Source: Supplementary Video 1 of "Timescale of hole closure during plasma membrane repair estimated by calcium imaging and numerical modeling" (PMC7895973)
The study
The authors injure the plasma membrane of cultured MCF7 human breast carcinoma cells with a pulsed 355 nm UV laser, image intracellular calcium, and compare the recordings with a numerical diffusion model.

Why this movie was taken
It is the full time-lapse behind one of the paper's example image series. The cell expresses GCaMP6s-CAAX, a plasma membrane-targeted calcium sensor (greyscale, brighter when calcium rises). Single panel, spinning disc fluorescence microscopy, 63X objective, 488 nm excitation, 37 °C, cells in medium on a glass-bottom dish. The laser hits a small region (1–2 µm²) for under about 100 ms, at a point chosen close to the cell border; the site is not marked in the two frames seen. The stated imaging rate is 2 frames per second; the printed clock runs from 00:00 to 00:30, read as minutes:seconds. In the paper's figure, time 0 is the laser injury; that the movie clock uses the same zero is likely but not stated. Scale bar 20 µm.

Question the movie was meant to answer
How is the calcium signal distributed in the cell, in space and over time, around a local laser injury of the plasma membrane?

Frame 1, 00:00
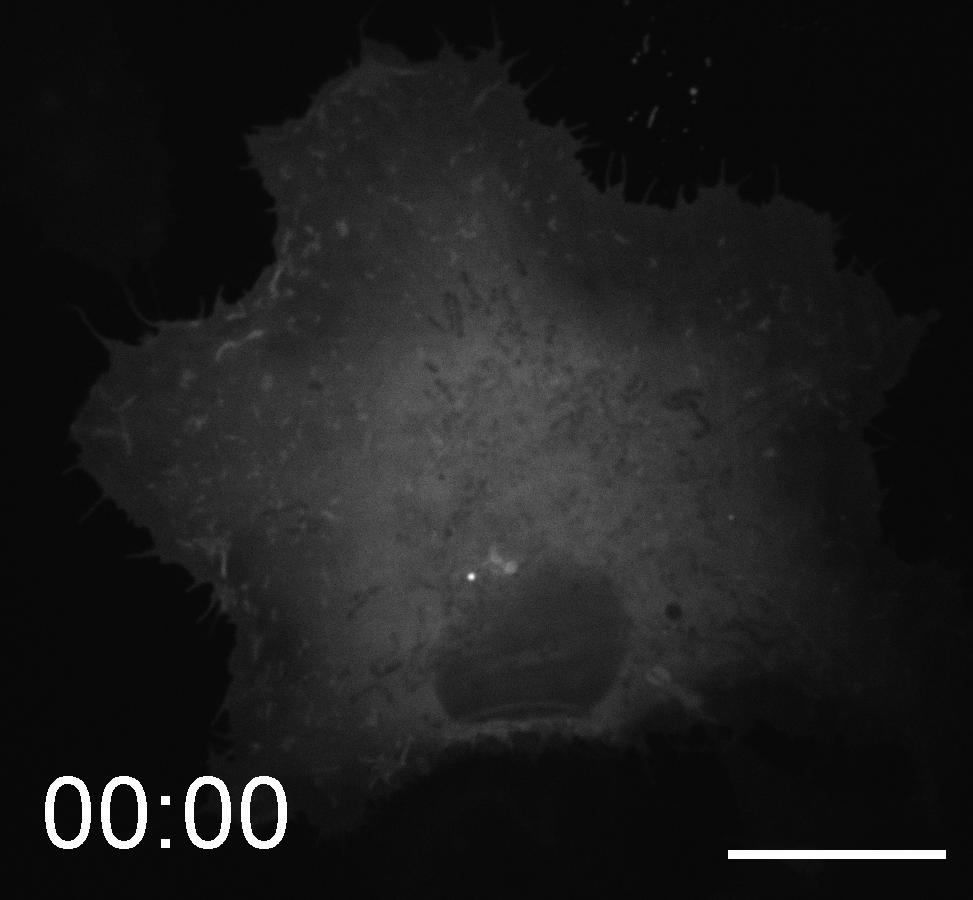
This MCF7 cell is still at rest, its plasma membrane holding back a steep calcium gradient. In mammalian cells generally, cytosolic calcium is near 100 nM against 1-2 mM outside, maintained by plasma membrane and ER pumps. A hole therefore admits calcium within milliseconds, and that influx recruits repair proteins such as annexins and ESCRT-III. Buffers, pumps and organelles shape how far the calcium spreads, while release from the ER could extend it. The laser will open a small wound near the cell border, testing whether the rise stays local or crosses the cell.

GCaMP6s-CAAX, anchored to the inner membrane face, reports this resting state as dim fluorescence with no bright focus at any edge, so no injury response is visible yet, even if this frame marks the laser pulse. The cell is broadly spread, with fine filopodia or retraction fibres along its margin. Short bright streaks are probably membrane folds or tubules, where more sensor is stacked. The smoother central glow probably reflects thicker cytoplasm and some internal sensor rather than higher calcium. The nucleus largely excludes the sensor, as do dark rods that are probably mitochondria; the bright spots beside the nucleus are likely sensor-laden endosomes or Golgi.

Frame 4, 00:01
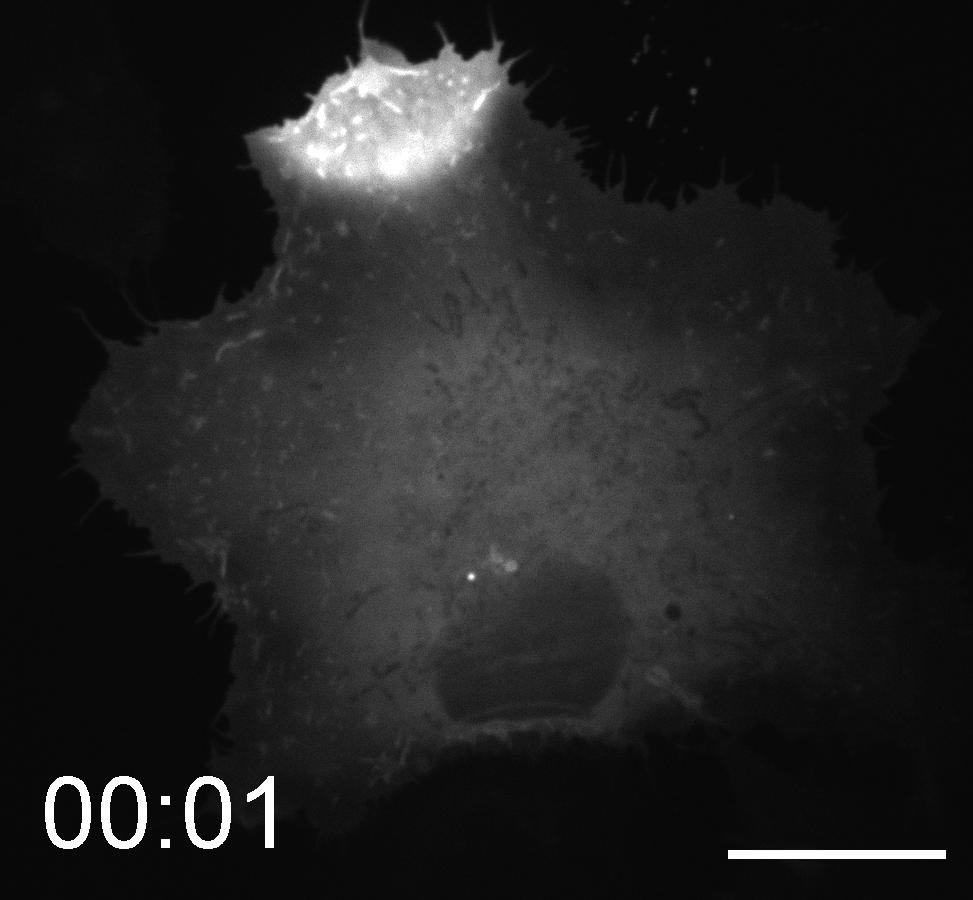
The plasma membrane has been breached near the tip of one lobe, and external calcium is now pouring down its gradient into the cytoplasm. GCaMP6s-CAAX lights up first just inside that margin, around a star of membrane folds that probably marks the wound. The signal reaches about 6 µm inward, then roughly 10 and 13 µm at half-second steps. This slowing spread fits calcium diffusing while buffers, many of them immobile, bind it (PMC4335178), as free ions would cross the cell much faster.

The cell is therefore split into a flooded lobe, where the sensor is about eightfold brighter than at rest, and a body still near rest. The sharp front probably reflects buffers that must fill before calcium moves on, plus the steep, high-affinity response of GCaMP-type sensors (half-response around 100-300 nM, PMC5138832), which may saturate behind it and hide a steeper gradient toward the wound. The brighter band just behind the front travels with it: cytoplasm near the tip brightens, then dims by about a tenth within half a second, so fixed thickness or sensor density cannot be the whole cause. Calcium may overshoot before slower buffers take their share, or the sensor may dim at very high calcium or lower pH; ER release is possible but not shown. Streaks already visible at rest brighten in place, supporting sensor-rich membrane folds. The margin has not retracted, and the front's advance suggests the wound is still admitting calcium, though calcium already inside could also spread.

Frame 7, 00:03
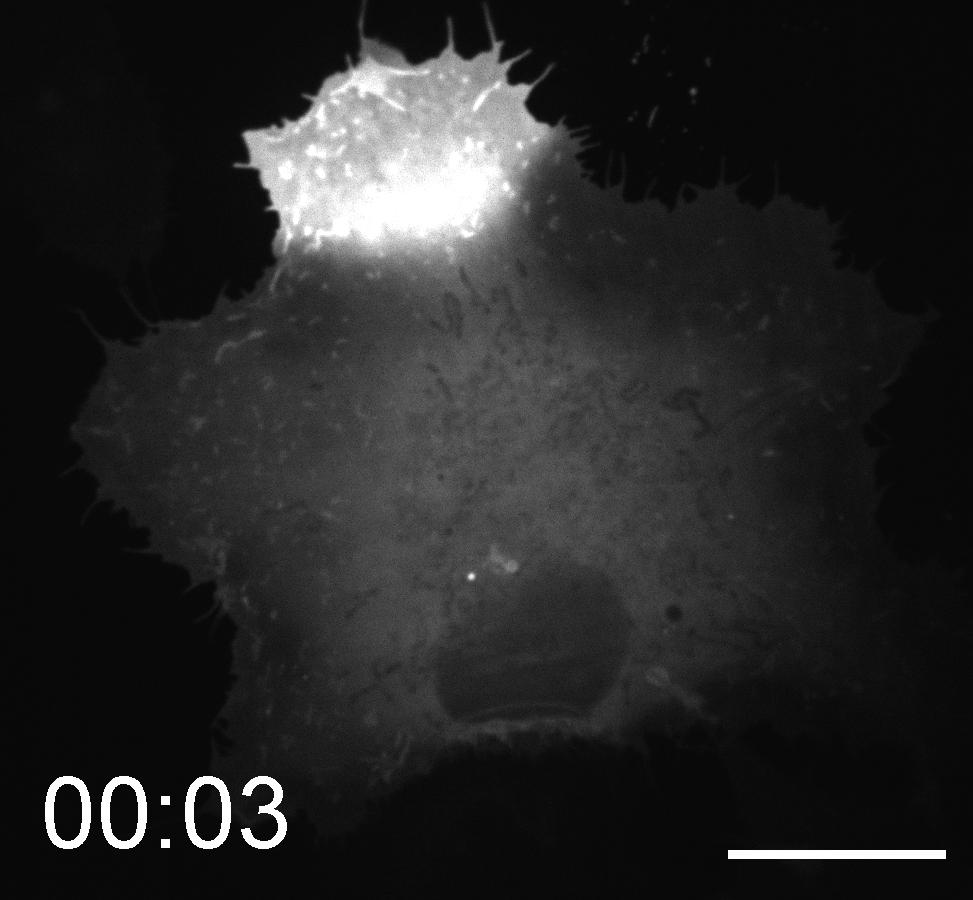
Calcium keeps moving from the injured lobe toward the cell body, but more slowly, as each new micron of cytoplasm brings fresh buffer to fill and a wider volume to supply. The GCaMP6s-CAAX front moves from about 13 to 18.5 µm from the margin, covering about 2.5 µm in the first half second and then just under 2 µm per step. That deceleration favours buffered diffusion over a regenerative ER wave, which would typically hold its speed.

The tip dims by about a tenth once the front has passed, then levels off at roughly seven times its resting brightness, so calcium there remains high enough to keep the sensor bright. The wound may still be leaking, but slow sensor unbinding or saturation means sealing cannot be judged yet. The band behind the front grows brighter as it enters the lobe's base, probably because thicker cytoplasm there holds more sensor: that region was already brighter at rest, and its relative rise is no larger than the tip's as far as the near-clipped display can show. Filopodia beside the lobe brighten as calcium reaches their bases, while the far lobes and the cytoplasm around the nucleus remain near rest.

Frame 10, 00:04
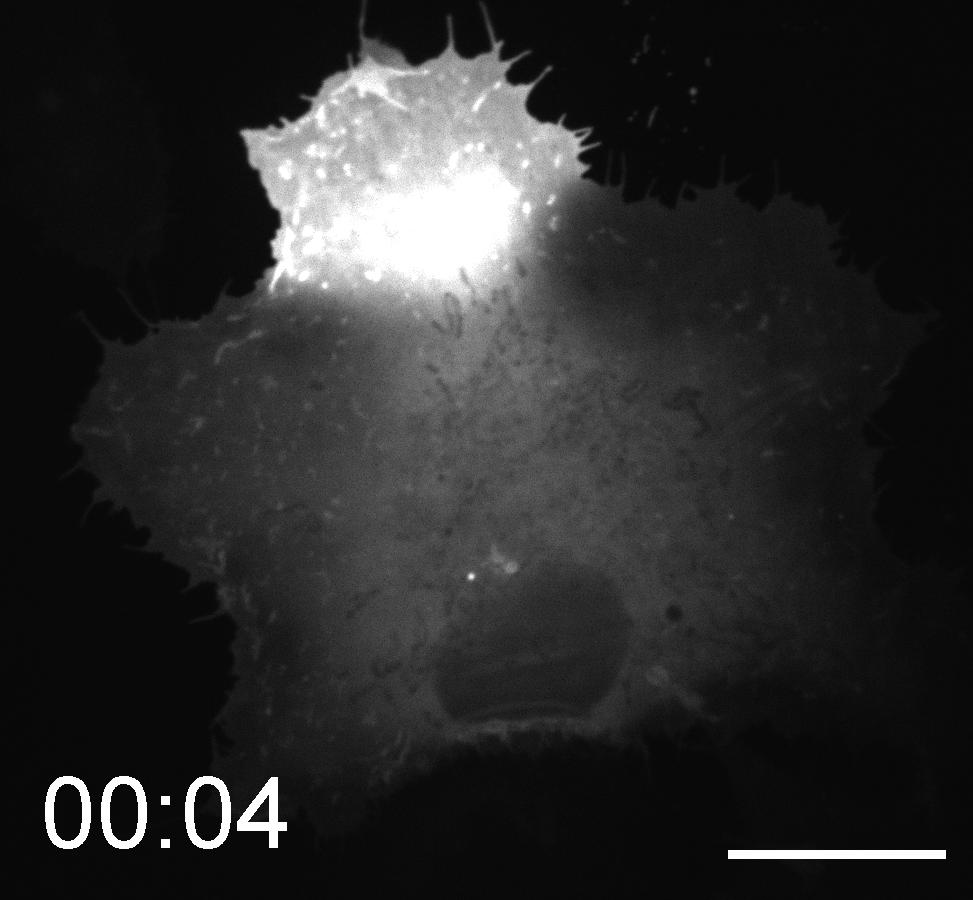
Calcium is now leaving the lobe and entering the wider cell body, and its advance keeps slowing. The GCaMP6s-CAAX front gains about 4 µm in 1.5 s, roughly 1.4 µm per step, reaching some 22-23 µm from the margin. This further favours buffered diffusion, with calcium now spreading sideways too: it lights the filopodia and membrane spots at the shoulder with the neighbouring lobe. The front bulges toward the mitochondria-rich centre, where thicker cytoplasm probably carries more calcium and holds more sensor, though out-of-focus light may exaggerate its reach. ER or mitochondrial contributions cannot be read from this sensor.

The flooded lobe stays bright, so resealing still cannot be judged. A long membrane streak near the tip begins to shorten, perhaps a tubule retracting or vesiculating, while most of the lobe's other spots were already compact at rest. Two short filopodia on the lobe's side margin disappear within about a second, one of them blurring as it sweeps aside, so they probably fold back, lift from focus or retract; calcium-activated actin severing or myosin contraction could explain it. The distant lobes and perinuclear cytoplasm remain near rest.

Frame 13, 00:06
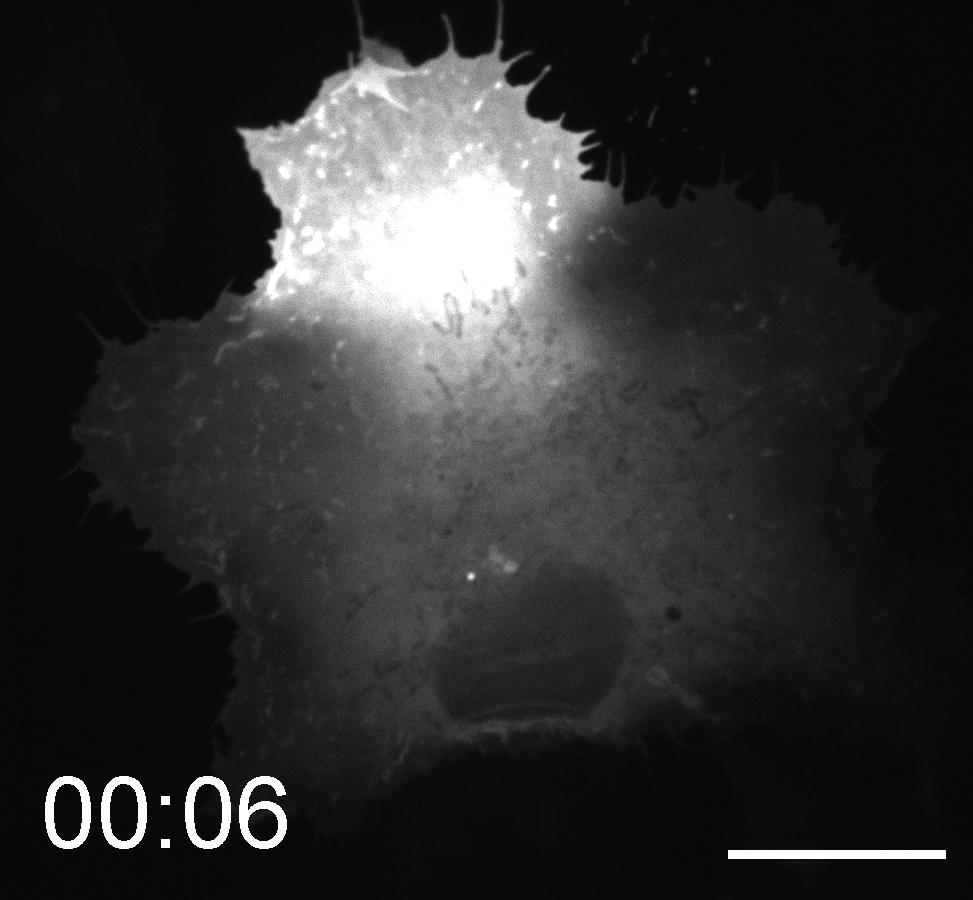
Calcium is now seeping into the cell body as a shallow gradient, probably because supply through the narrow lobe is spread over a widening, thicker volume while buffers and pumps remove part of it. The front of strong GCaMP6s-CAAX signal gains about 3 µm in 1.5 s, reaching some 26 µm from the margin, slightly less than in the previous interval, and a fainter rise reaches beyond 30 µm into the mitochondria-rich centre. This softening suggests calcium levels within the sensor's graded range, and diffusion rather than a regenerative ER wave, though out-of-focus light may broaden it.

Calcium also rounds the shoulder toward the neighbouring lobe, lighting membrane streaks and filopodia there, and begins to light folds at the opposite one. Mitochondria stand out as dark rods in the brighter cytoplasm, confirming only that they lack sensor, not whether they take up calcium.

The brightest zone retreats slightly on its wound-facing and lateral sides. Calcium there may be starting to fall as influx weakens, but the change is small and the lobe stays bright, so resealing is unproven. The cytoplasm around the nucleus and distant lobes remain near rest.

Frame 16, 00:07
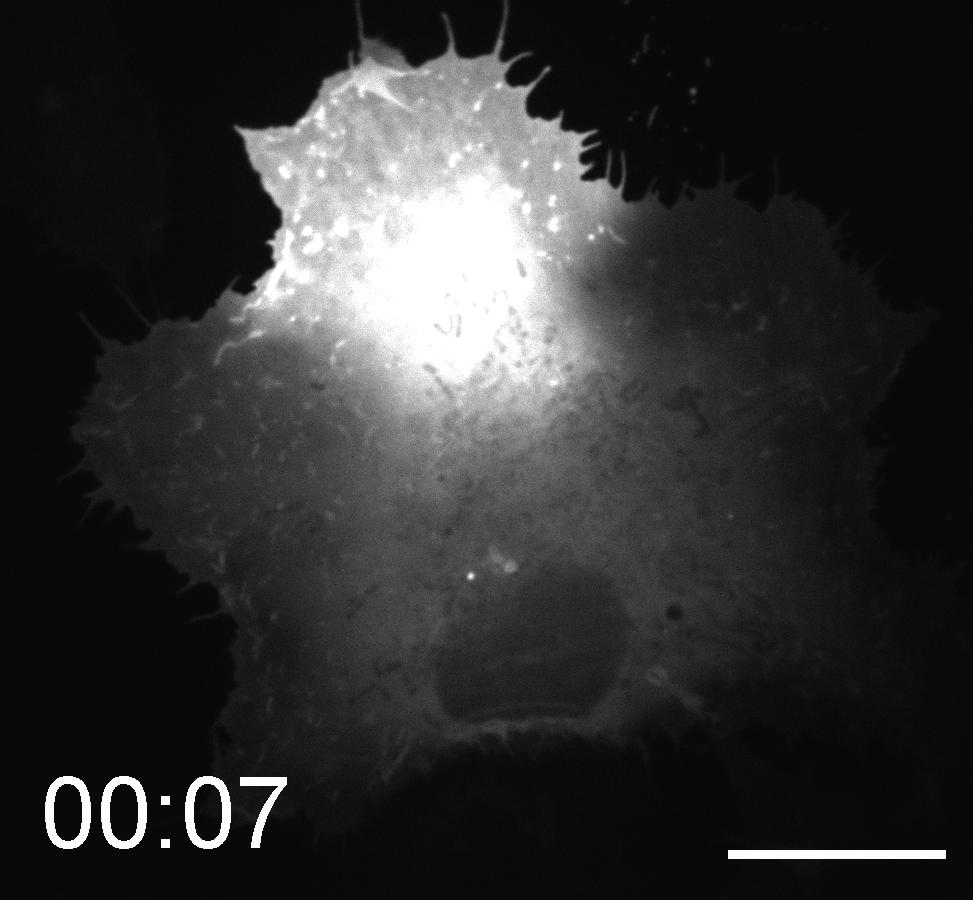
Calcium keeps filling the cytoplasm it had only seeped into, and its spread into the cell body goes on slowing. Measured against each place's own resting brightness, the front of strong GCaMP6s-CAAX signal gains about 3 µm in 1.5 s, to some 28-30 µm from the margin, slightly less than before. The zone that looks brightest appears to leap further, by about 5 µm toward the centre, but it is spreading into thick, sensor-rich cytoplasm that was already brighter at rest, and the display is near its ceiling there. A modest calcium rise is enough to push that region to full brightness, so the leap is not evidence of an accelerating wave. So far the distance covered grows roughly with the square root of time, as diffusion slowed by buffers would predict; local ER release is not excluded, but the front still fades gradually and no separate focus ignites ahead.

Calcium also spreads strongly around the shoulder toward the neighbouring lobe, where the signal climbs from roughly two to four times rest, but only slightly around the opposite one. Membrane folds at the shoulders light up and begin to look beaded. The lobe fades only slightly, so resealing remains unproven. Mitochondria stay dark and mostly keep their shape as calcium surrounds them. The cytoplasm around the nucleus and distant lobes remain near rest.

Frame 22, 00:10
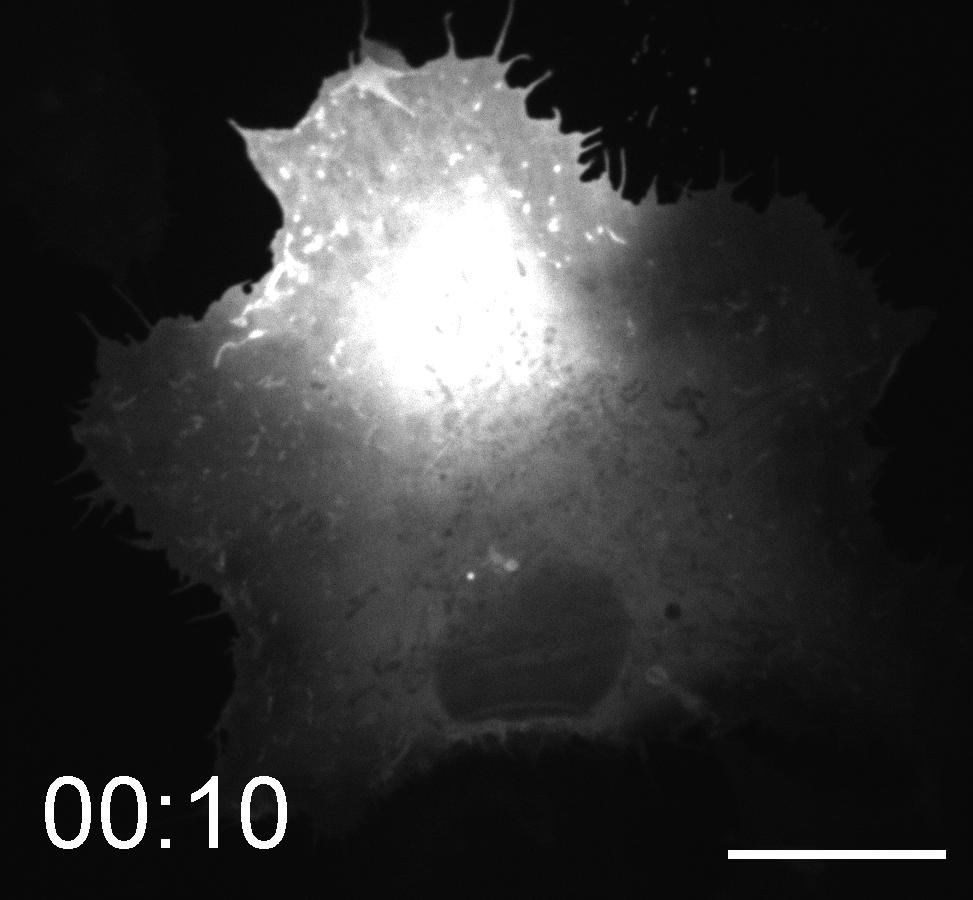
Calcium entry is now roughly matched by its spread, binding and removal, so the signal creeps rather than surges. The strongest GCaMP6s-CAAX zone gains only about 2-3 µm toward the centre in some 3 s, continuing the steady slowing of the earlier intervals and almost stopping by the end. A regenerative ER wave would probably have kept going, so buffered diffusion from a weakening source fits better, though limited ER release remains possible.

The zone's wound-facing edge recedes by about 1 µm or more as its inner edge advances, and the lobe behind it dims by a few per cent, suggesting that supply from the wound is weakening while calcium already inside redistributes. The lobe remains well above rest, so complete resealing is not shown.

Calcium also edges further around both shoulders, where membrane folds brighten. Beside one shoulder, the margin curls around a small gap, perhaps through local actin remodelling. The lobe's side margin draws in between pointed corners, so myosin may be pulling on the cortex between adhesions. The dark mitochondria at the front are increasingly lost because the display clips and light from above and below fills in, not because they have evidently fragmented. The cytoplasm around the nucleus and distant lobes stay near rest.

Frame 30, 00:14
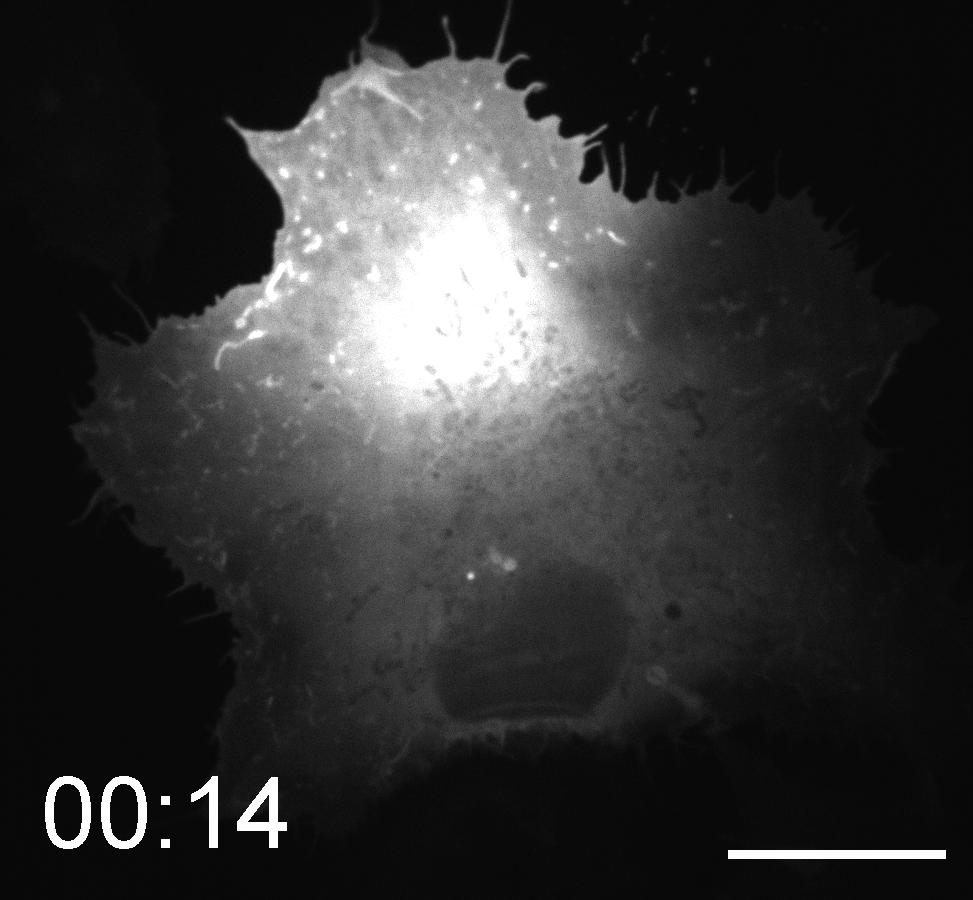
Calcium removal and dilution now outpace supply in the most flooded cytoplasm, so the response turns from spreading to recovery. The strongest GCaMP6s-CAAX zone holds for about the first second, then shrinks from both sides, by roughly 2-3 µm on its wound-facing side and less on its inner side, while the lobe dims by about a tenth. Low-level calcium still spreads a little at the edges: the shoulder on the gap side brightens by about a fifth, and the weakly raised area widens slightly, as diffusion down a flattening gradient predicts. The distant cytoplasm stays nearly steady, which argues against general bleaching. Resealing that reduces influx is the likeliest explanation, as pumps, mitochondria and outward diffusion would then dominate, but a residual leak remains possible. A saturated sensor would hide the first part of any fall and GCaMP6s releases calcium slowly, so the real fall probably began earlier.

Mitochondria reappear as separate dark rods within the fading zone, so they had been hidden by its brightness rather than fragmented. A faint halo persists around the zone with no new bright front, further weakening the case for a regenerative ER wave.

At the shoulder, the cell closes the small marginal gap by about 12 s, probably through local protrusion or membrane spreading. The membrane folds stay beaded, so any remodelling outlasts the calcium peak.

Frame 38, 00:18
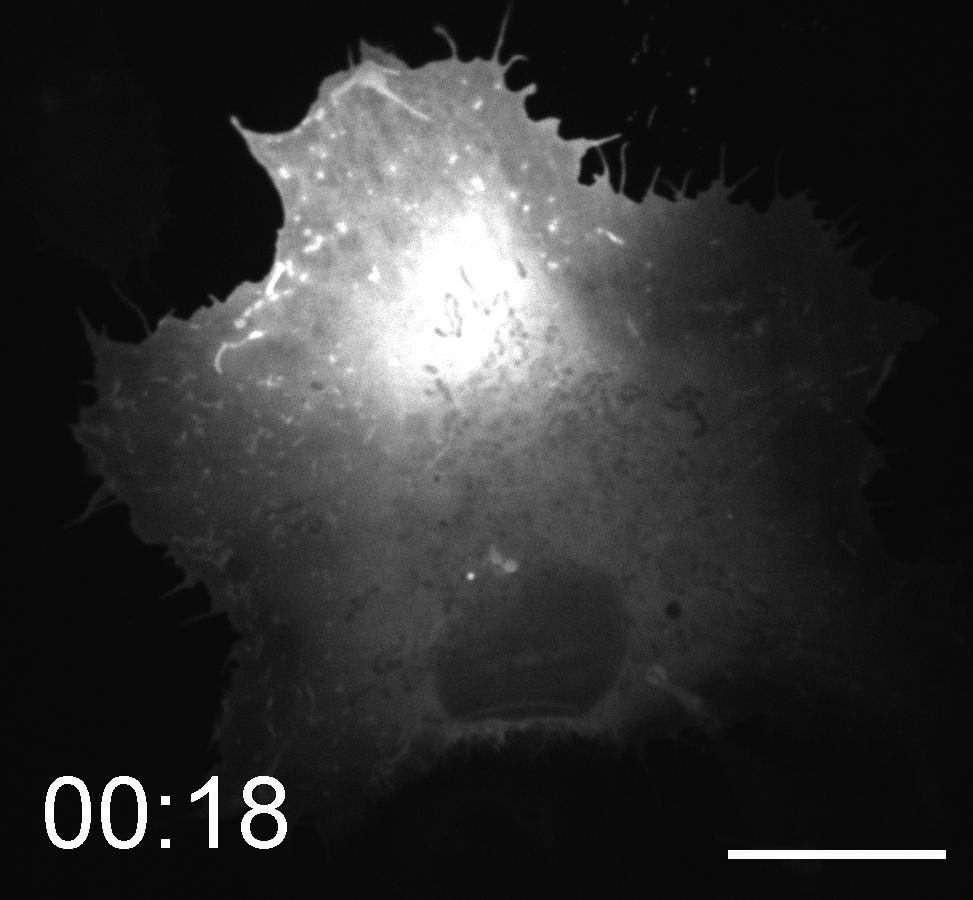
Calcium recovery continues without appreciable new spread: the cell is now clearing or diluting calcium faster than the wound supplies it. The strongest GCaMP6s-CAAX zone shrinks gradually, by about 3 µm on its outer flank and 1-2 µm toward the nucleus, with little change at its wound-facing edge, while the lobe dims slightly. It contracts in place, and the cytoplasm around the nucleus does not brighten, so the calcium is not moving on as a wave. Buffers, pumps and perhaps mitochondrial uptake probably lower it, while diffusion thins the rest below what the sensor detects.

The last bright core sits among mitochondria at the base of the lobe, where cytoplasm was already brighter at rest and so probably holds more sensor; it need not mark the highest calcium. More mitochondria emerge there as separate dark rods, most still intact in outline. The lobe remains above rest, which could mean a small leak, slow clearance or slow sensor unbinding.

At the tip, the cell folds back a thin membrane flap beside the probable wound and the filopodium rising from it fades from view, while an arm of the star of folds lengthens inward. Tension or membrane being drawn toward the wound could do this, but the actin is not labelled. A shoulder filopodium straightens and extends, showing that the margin stays active.

